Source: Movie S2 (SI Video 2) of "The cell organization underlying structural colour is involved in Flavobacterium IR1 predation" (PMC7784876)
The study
The authors grow IR1, a gliding bacterium whose ordered colonies show structural colour, next to other bacteria from the same brackish-water site, and test how the strains interact on low-nutrient agar. The main partner is Enterobacter cloacae B12, which is not motile in this assay.

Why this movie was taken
It shows the contact zone between the two strains at high cell density; a companion movie shows low density. B12 expresses GFP (green). IR1 is unlabelled and seen only in the grey transmitted-light image. No dead-cell stain is mentioned for this movie. Labels mark B12 (top) and IR1 (bottom); the white arrow was added by the authors. Confocal imaging, 100x objective, of an agar piece inverted onto an imaging chamber; the agar is probably ASWBLow. There are 57 frames, about 2.1 s apart, with the printed clock running from 0.0 to 117.6 s. Scale bar 20 µm.

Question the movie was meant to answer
Where the two strains meet at high density, how are the cells of each arranged, do they move and how, and does the appearance of B12 cells near IR1 change?

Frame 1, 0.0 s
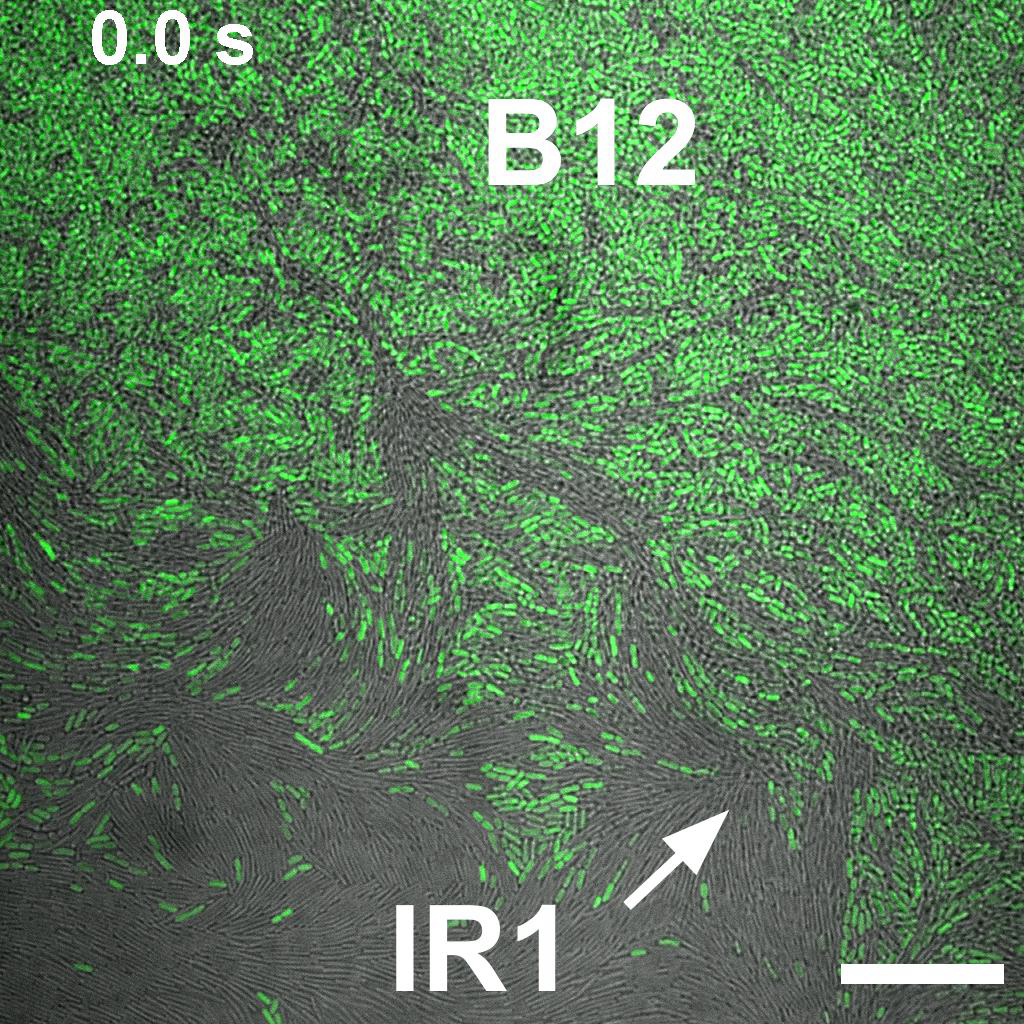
Two rod-shaped bacteria compete for space here on nutrient-poor agar. IR1 glides: in related Flavobacterium, a motor driven by proton motive force moves surface adhesins such as SprB along the cell, pulling it lengthwise without flagella, and close packing makes neighbours align. Enterobacter B12 is non-motile in this assay, so any travel it shows should come from being pushed or carried. Its GFP reports intact, protein-filled cytoplasm, so fading could mean leakage or lysis, though no dead-cell stain confirms that.

At the start, IR1 has already penetrated the B12 population, and the border is a broad mixing zone rather than a line. IR1's long, thin, unlabelled cells form tightly aligned sheets that bend, fan out and narrow into tongues running between B12 cells; the arrow marks where several such streams converge. Far from IR1, the shorter, stouter B12 cells are crowded with little common direction. Nearer, they are split into islands and isolated cells, many lying parallel to adjacent IR1, which suggests that the flowing sheets orient them. B12 fluorescence is uneven in the mixing zone, but expression or focal depth could explain that. The coming frames must show whether these streams are moving and whether individual B12 cells dim.

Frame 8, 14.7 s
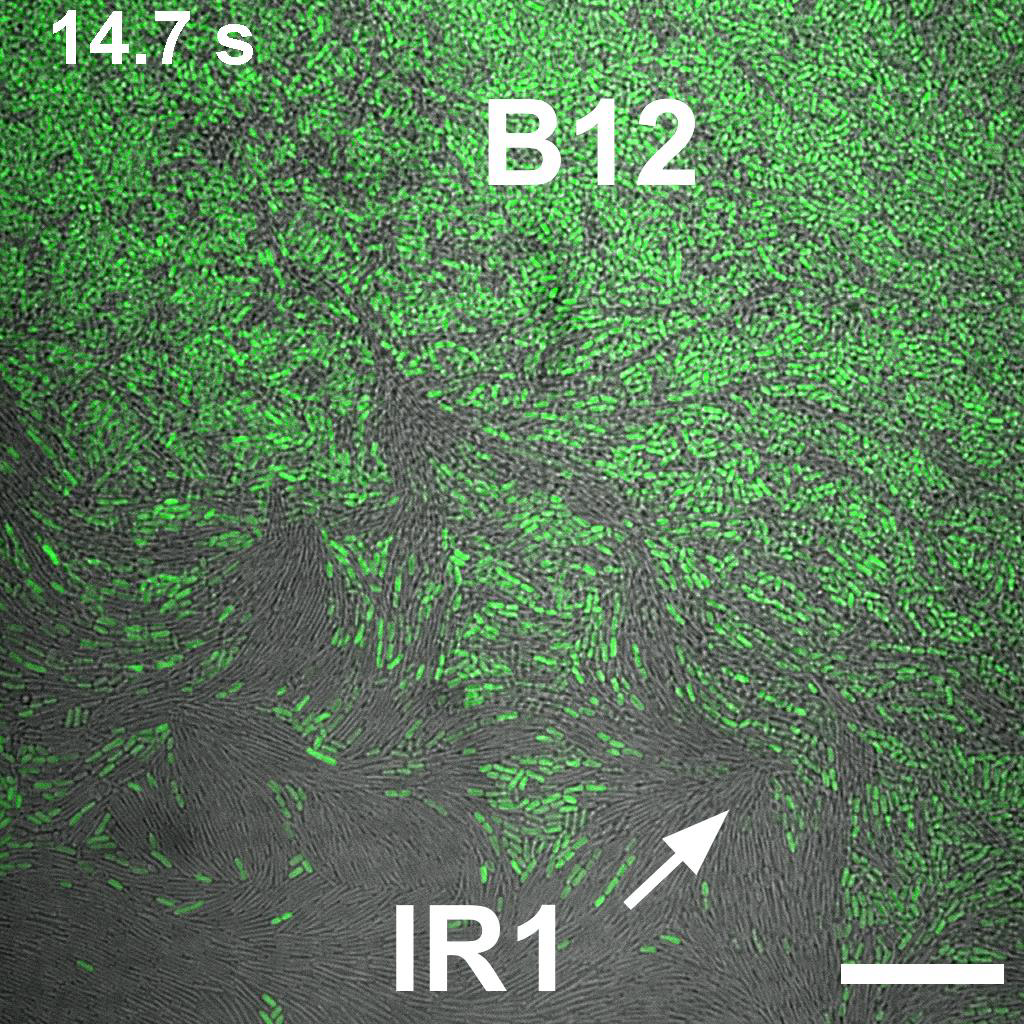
IR1 is gliding throughout its sheets, not only where their outlines change: within 2 s the fine texture of aligned rods is largely replaced, while deep B12 looks the same from image to image. At the arrow, the converging streams draw out into a sharper point that reaches 1-2 µm further into the cells beyond it. The cone-shaped sheet, capped from the start by a narrow IR1 column, raises a second, blunter lobe beside that column. This is what tightly packed, self-propelled rods should do: each cell probably slides lengthwise along its neighbours, so force focuses where streams meet and wedges IR1 into gaps.

B12 cells next to these streams move with them. A bright rod about 4 µm long at the edge of the lower sheet, perhaps a cell close to division, is carried about 3 µm toward the arrow in the first 6 s, in one step at roughly 1 µm/s. It then pauses and starts back, without obvious deformation, consistent with passive carriage. The larger B12 island between streams mostly keeps its place, with small local rearrangements, and distant B12 barely shifts, which rules out drift of the whole sample. Some B12 cells near the arrow look fainter, but they cannot be tracked securely enough to tell fluorescence loss from displacement or focal change.

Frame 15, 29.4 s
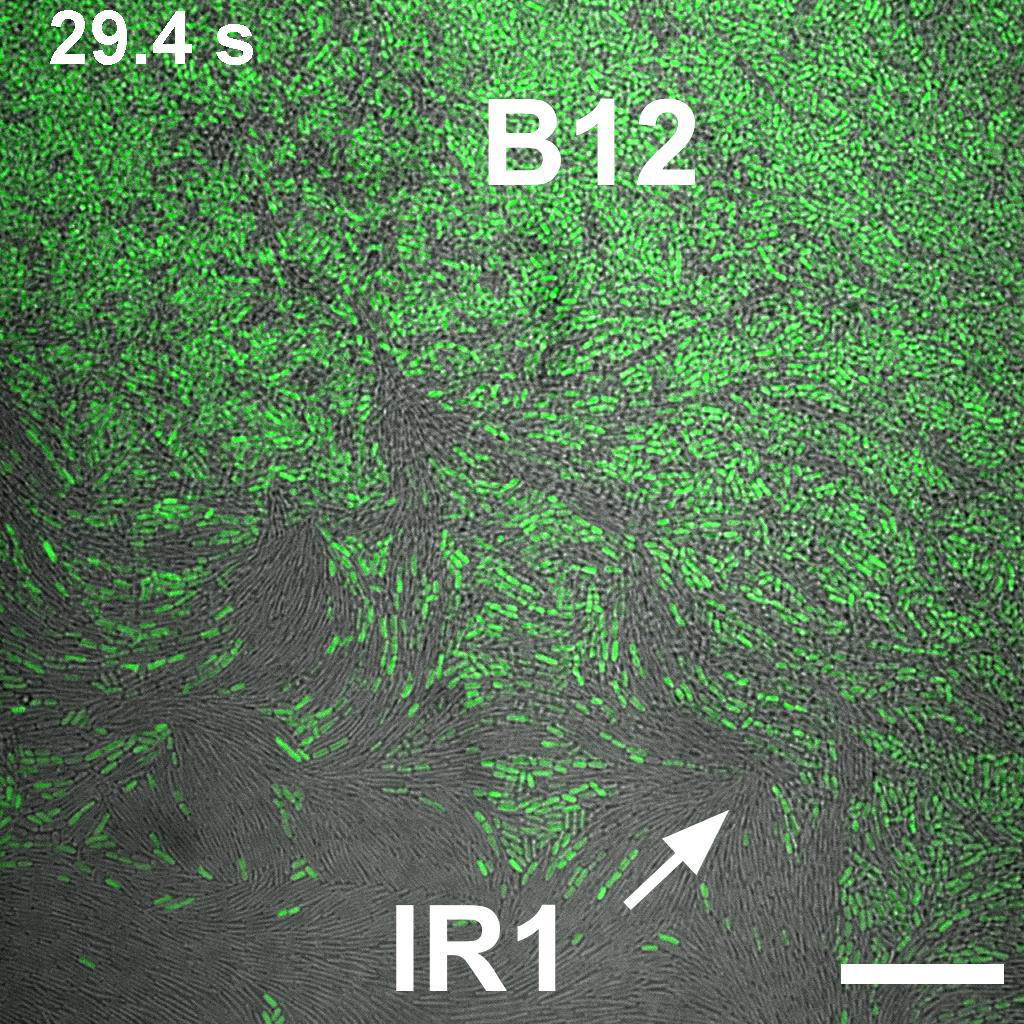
IR1 now drags B12 the other way: the direction of carriage at one place reverses within seconds. The bright long rod at the edge of the lower sheet, first carried toward the arrow, slides about 4 µm away from it, past its starting place, and turns to lie more steeply. Meanwhile cells in the band feeding the arrowed convergence shift a little toward it, some strung end to end, so neighbouring streams pull in different directions. Reversals of individual IR1 cells, or a changing balance between cells gliding both ways, could each flip the net drag; single gliders cannot be followed here to decide. The rod averages about 0.3 µm/s, with bursts of about 0.6. That is the speed of the cargo, not of IR1; freely gliding Flavobacterium johnsoniae averages 1.7 µm/s [PMC8986121].

The small triangular B12 island below that band keeps its outline, but its upper cells lie along the stream, as expected if sliding IR1 shears and rotates its edge. The arrowed point does not clearly advance further, and the column on the cone-shaped sheet holds its position, so flow can continue without steady invasion. The carried rod stays bright and rod-shaped, so IR1 contact causes no rapid GFP loss in it.

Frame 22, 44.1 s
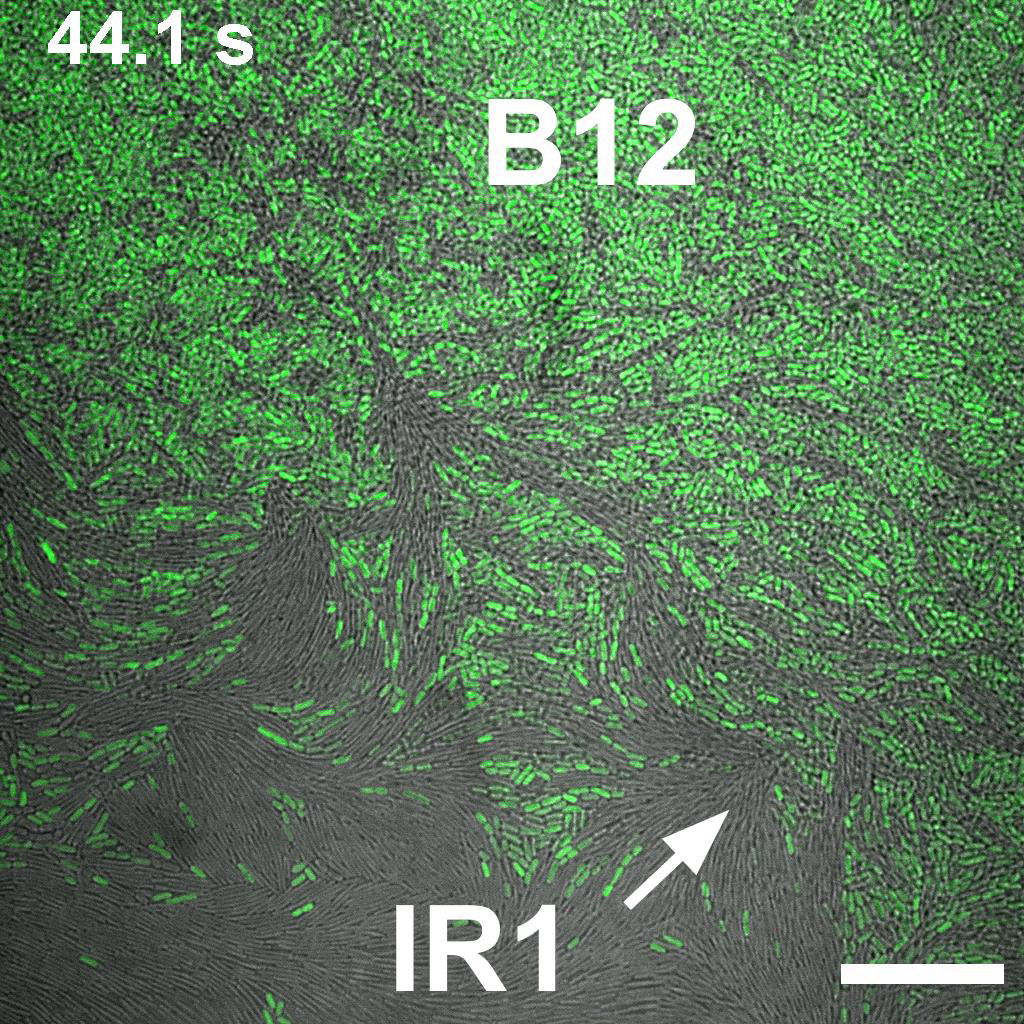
IR1's opposing streams keep stretching the mixing zone, and this now breaks up a small B12 cluster. The bright long rod at the edge of the lower sheet barely moves for the first few seconds, then slides about 2.5 µm further from the arrow. It swings back to a shallower angle as its neighbours, bunched at odd angles before, spread into an arc along the IR1 cells. Shear from aligned gliders would do this, turning passive rods to follow the local flow. B12 cells just below also drift about 2 µm the same way, whereas the arrowed IR1 tip reaches about 2 µm further into B12. The motion is thus uneven and directed locally, not one advancing front.

The column on the cone-shaped sheet and the file of end-to-end B12 beside it hold position, so alignment does not require net travel there. Among the drifting cells, a dim one stays dim beside its brighter neighbour, which suggests pre-existing variation in GFP or focal depth, with no progressive leakage over 15 s.

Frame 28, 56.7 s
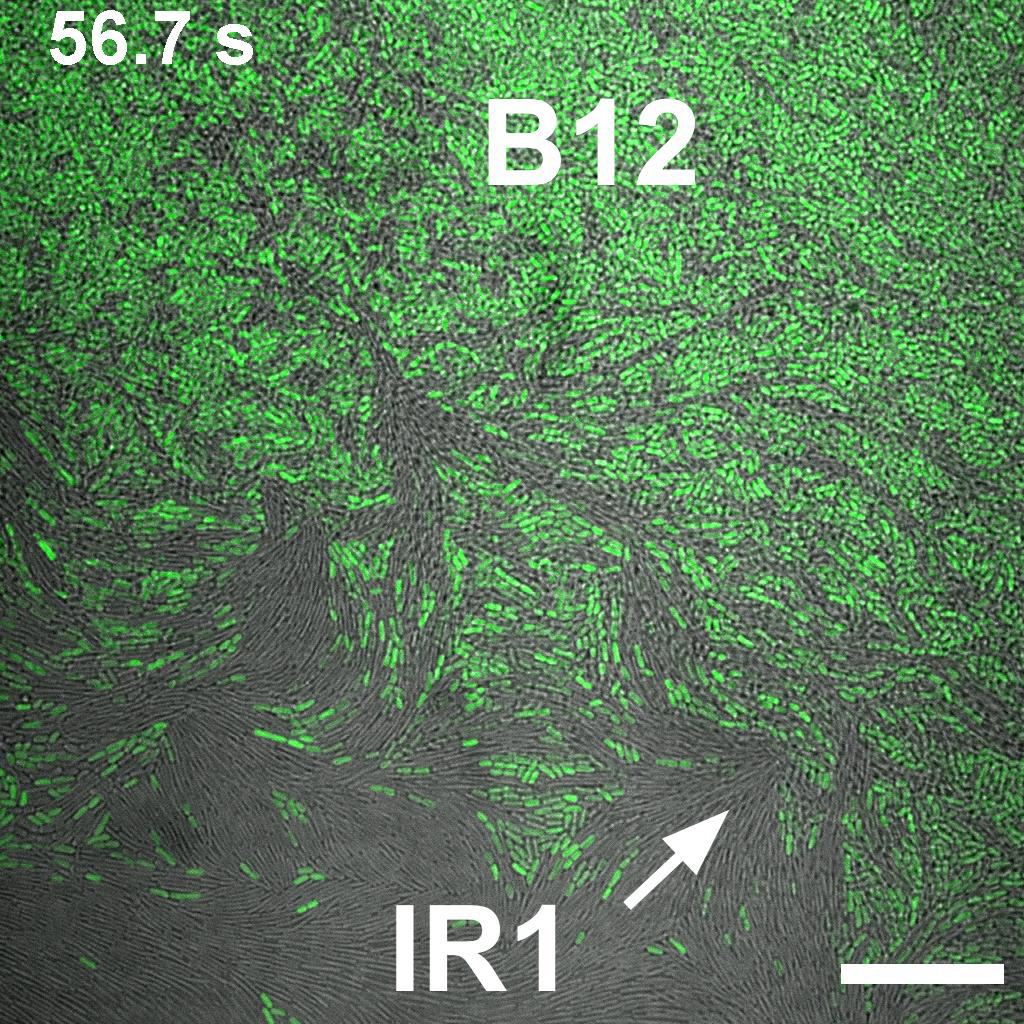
IR1 keeps gliding while its cargo stalls. The fine rod texture of the streams is replaced as fast as before, yet the bright long rod on the lower sheet, displaced in each earlier interval, drifts about 1 µm further and comes partly back, and the arc of cells beside it holds too. Carriage is therefore intermittent even though the gliders have not stopped. Cells gliding both ways along the same sheet may be cancelling each other's drag; individual gliders cannot be followed well enough to prove it.

At the cone-shaped sheet, a B12 rod now lies in the cleft between the original IR1 column and the newer lobe, which has sharpened, so the two become separate points. Along the band feeding the arrowed convergence, a few B12 cells settle into a nearly straight, end-to-end file, and the upper rows of the small island beneath lie flatter along the stream. B12 also lines up along the far flank of the arrowed point, whose tip makes little clear advance.

The filed cells look dim, but their identities are uncertain and focal depth could differ. The stalled rod stays bright, so there is still no evidence of rapid leakage.

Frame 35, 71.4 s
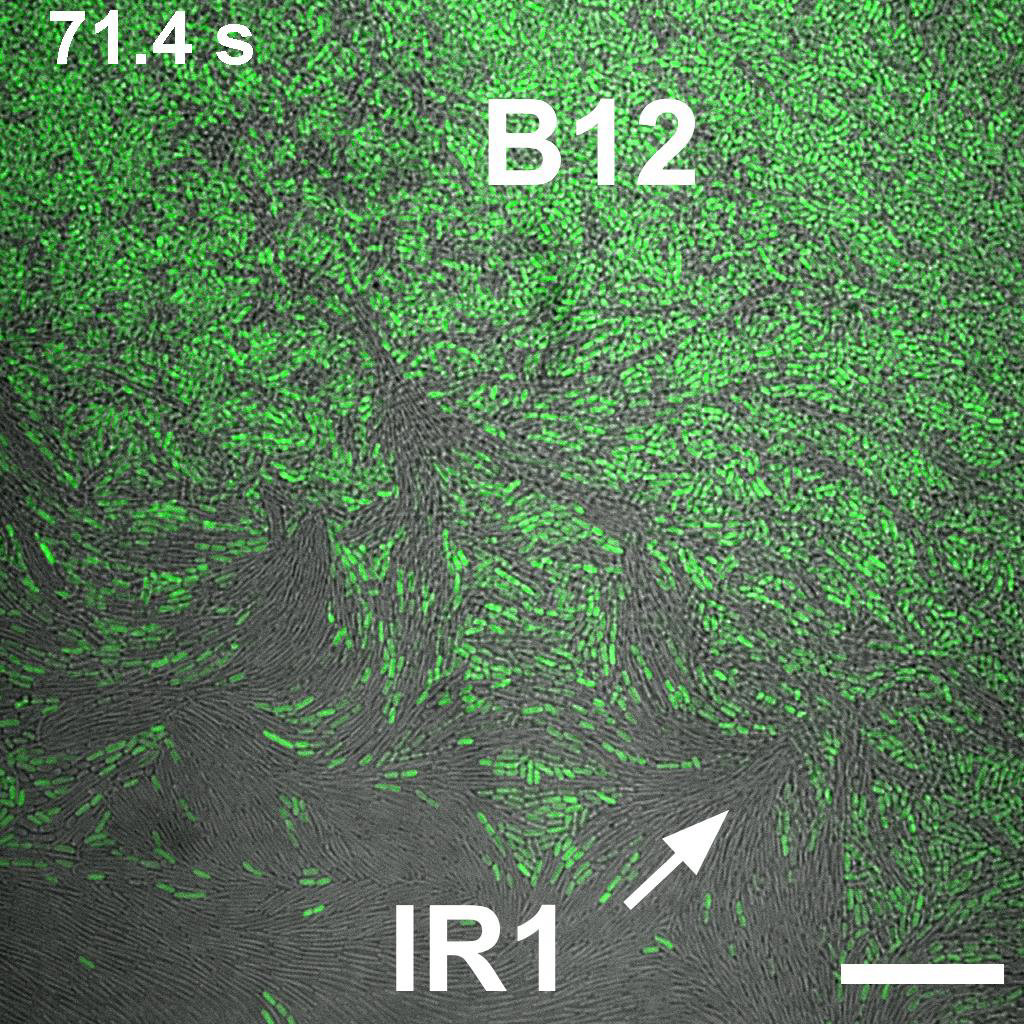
IR1 keeps pushing at the arrowed convergence while the surrounding streams mostly shear in place. The tip reaches roughly 2 µm further into B12, a modest, gradual gain over about 15 s, so the earlier stall there was only a pause. IR1 cells probably still slide along one another behind the tip, with much of their force balanced by opposing streams and packed B12.

The B12 beside the band feeding that tip shows that shear does more than align cells. A few rods near the middle of its upper group, which have lain obliquely across the stream since the start, now turn almost upright, side by side, while the rods around them still follow the stream. Squeezing from IR1 on both sides, or unequal flow along the edges, could turn them; the movie cannot separate these. The file nearer the tip stays end to end with little net travel.

The bright long rod on the lower sheet is pulled back toward the arrow by about 1.2 µm, nearly all within 2 s around 65 s, then rests at a steeper angle. Such a jump suggests a brief imbalance between gliders pulling opposite ways. The rod stays bright. Deeper B12 is largely unchanged, and no securely followed cell fades.

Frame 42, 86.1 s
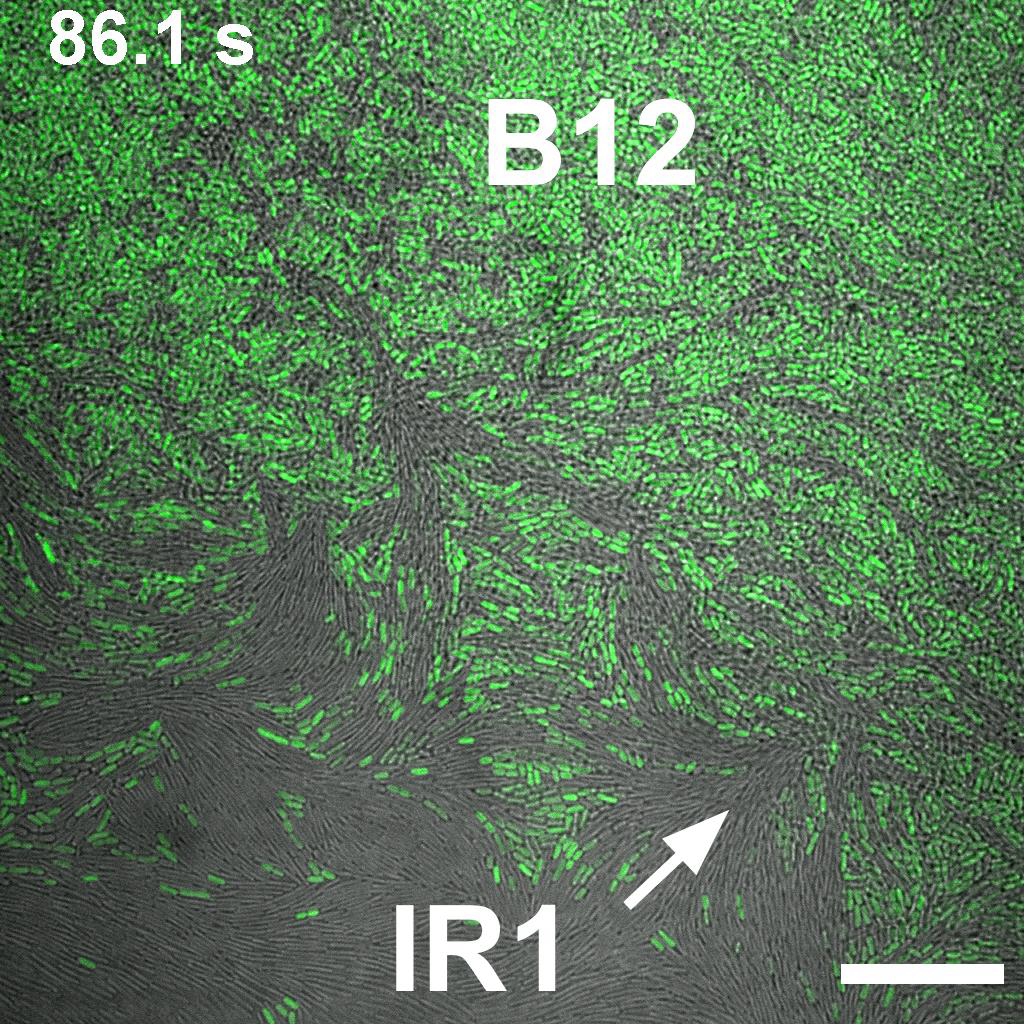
IR1 continues to shear the mixing zone without a clear general advance, and the large B12 island between its upright streams shows how far that ordering reaches. Along the island's border nearest the arrow, B12 rods keep the steep column, parallel to the adjoining IR1 sheet, that has stood since the start, while many rods inside still lie across it. Sliding contact probably orients only the outermost layers, because crowding keeps the interior from turning.

In the smaller group beneath the band, the upright rods stay across the stream, held by their neighbours on both sides. At the convergence, IR1 and flanking B12 shift locally, with at most about 1 µm of further penetration.

One cell there changes appearance. A bright B12 rod at the lower end of the wedge flanking the arrowed point dims to about half within 2 s, just before 86.1 s, while a bright rod beside it and the deep B12 keep their signal. The change is therefore local to that spot. The rod may have tilted or been pushed out of the focal plane, been replaced by a dim neighbour, or lost GFP; one such case cannot tell these apart. The bright long rod on the lower sheet moves less than 1 µm and remains bright.

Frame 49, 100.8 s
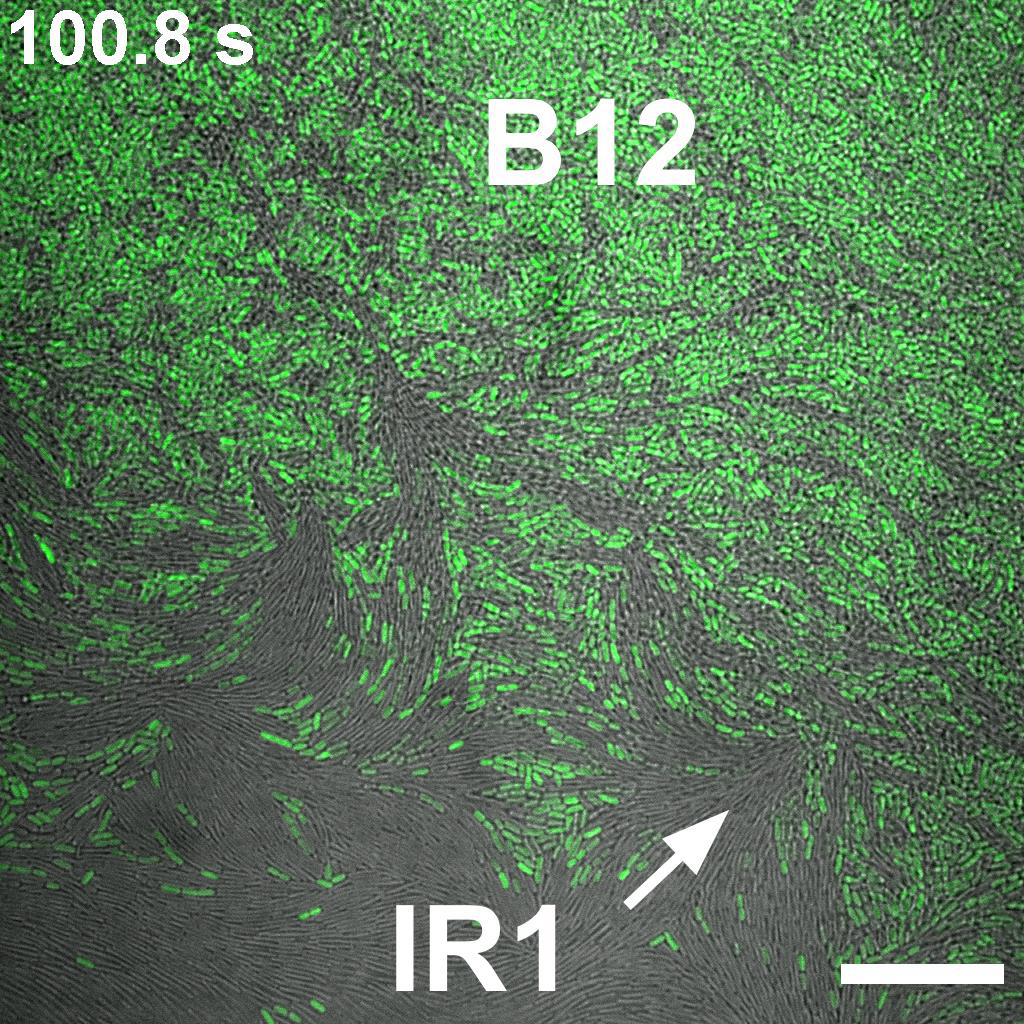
IR1 now probes B12 through a narrow side channel: at the cone-shaped sheet, the older column, already split from the main point by a B12 rod in the cleft, leans over and reaches roughly 3-4 µm deeper between crowded B12 cells, while the main point stays nearly fixed. Gliding force probably concentrates where a bundle finds a weak path, so penetration happens locally even when the larger sheet is balanced.

The small B12 group next to the band feeding the arrowed point keeps a lens-like outline, tapering where IR1 streams meet at its ends, with rods still standing across its middle; sliding flanks seem to shape the edge while packing traps misaligned cells within. The steep B12 column at the larger island's border persists, so this alignment lasts without net travel.

The arrowed convergence sharpens but does not clearly advance. In the wedge flanking it, a bright, short rod comes into view by about 92 s, some 2 µm beyond where the rod dimmed earlier, while dim rods remain at the old place. That rod may have been displaced and tilted back into focus, but a different cell is equally possible, so GFP loss there is neither shown nor excluded. The bright long rod hardly moves and stays bright.

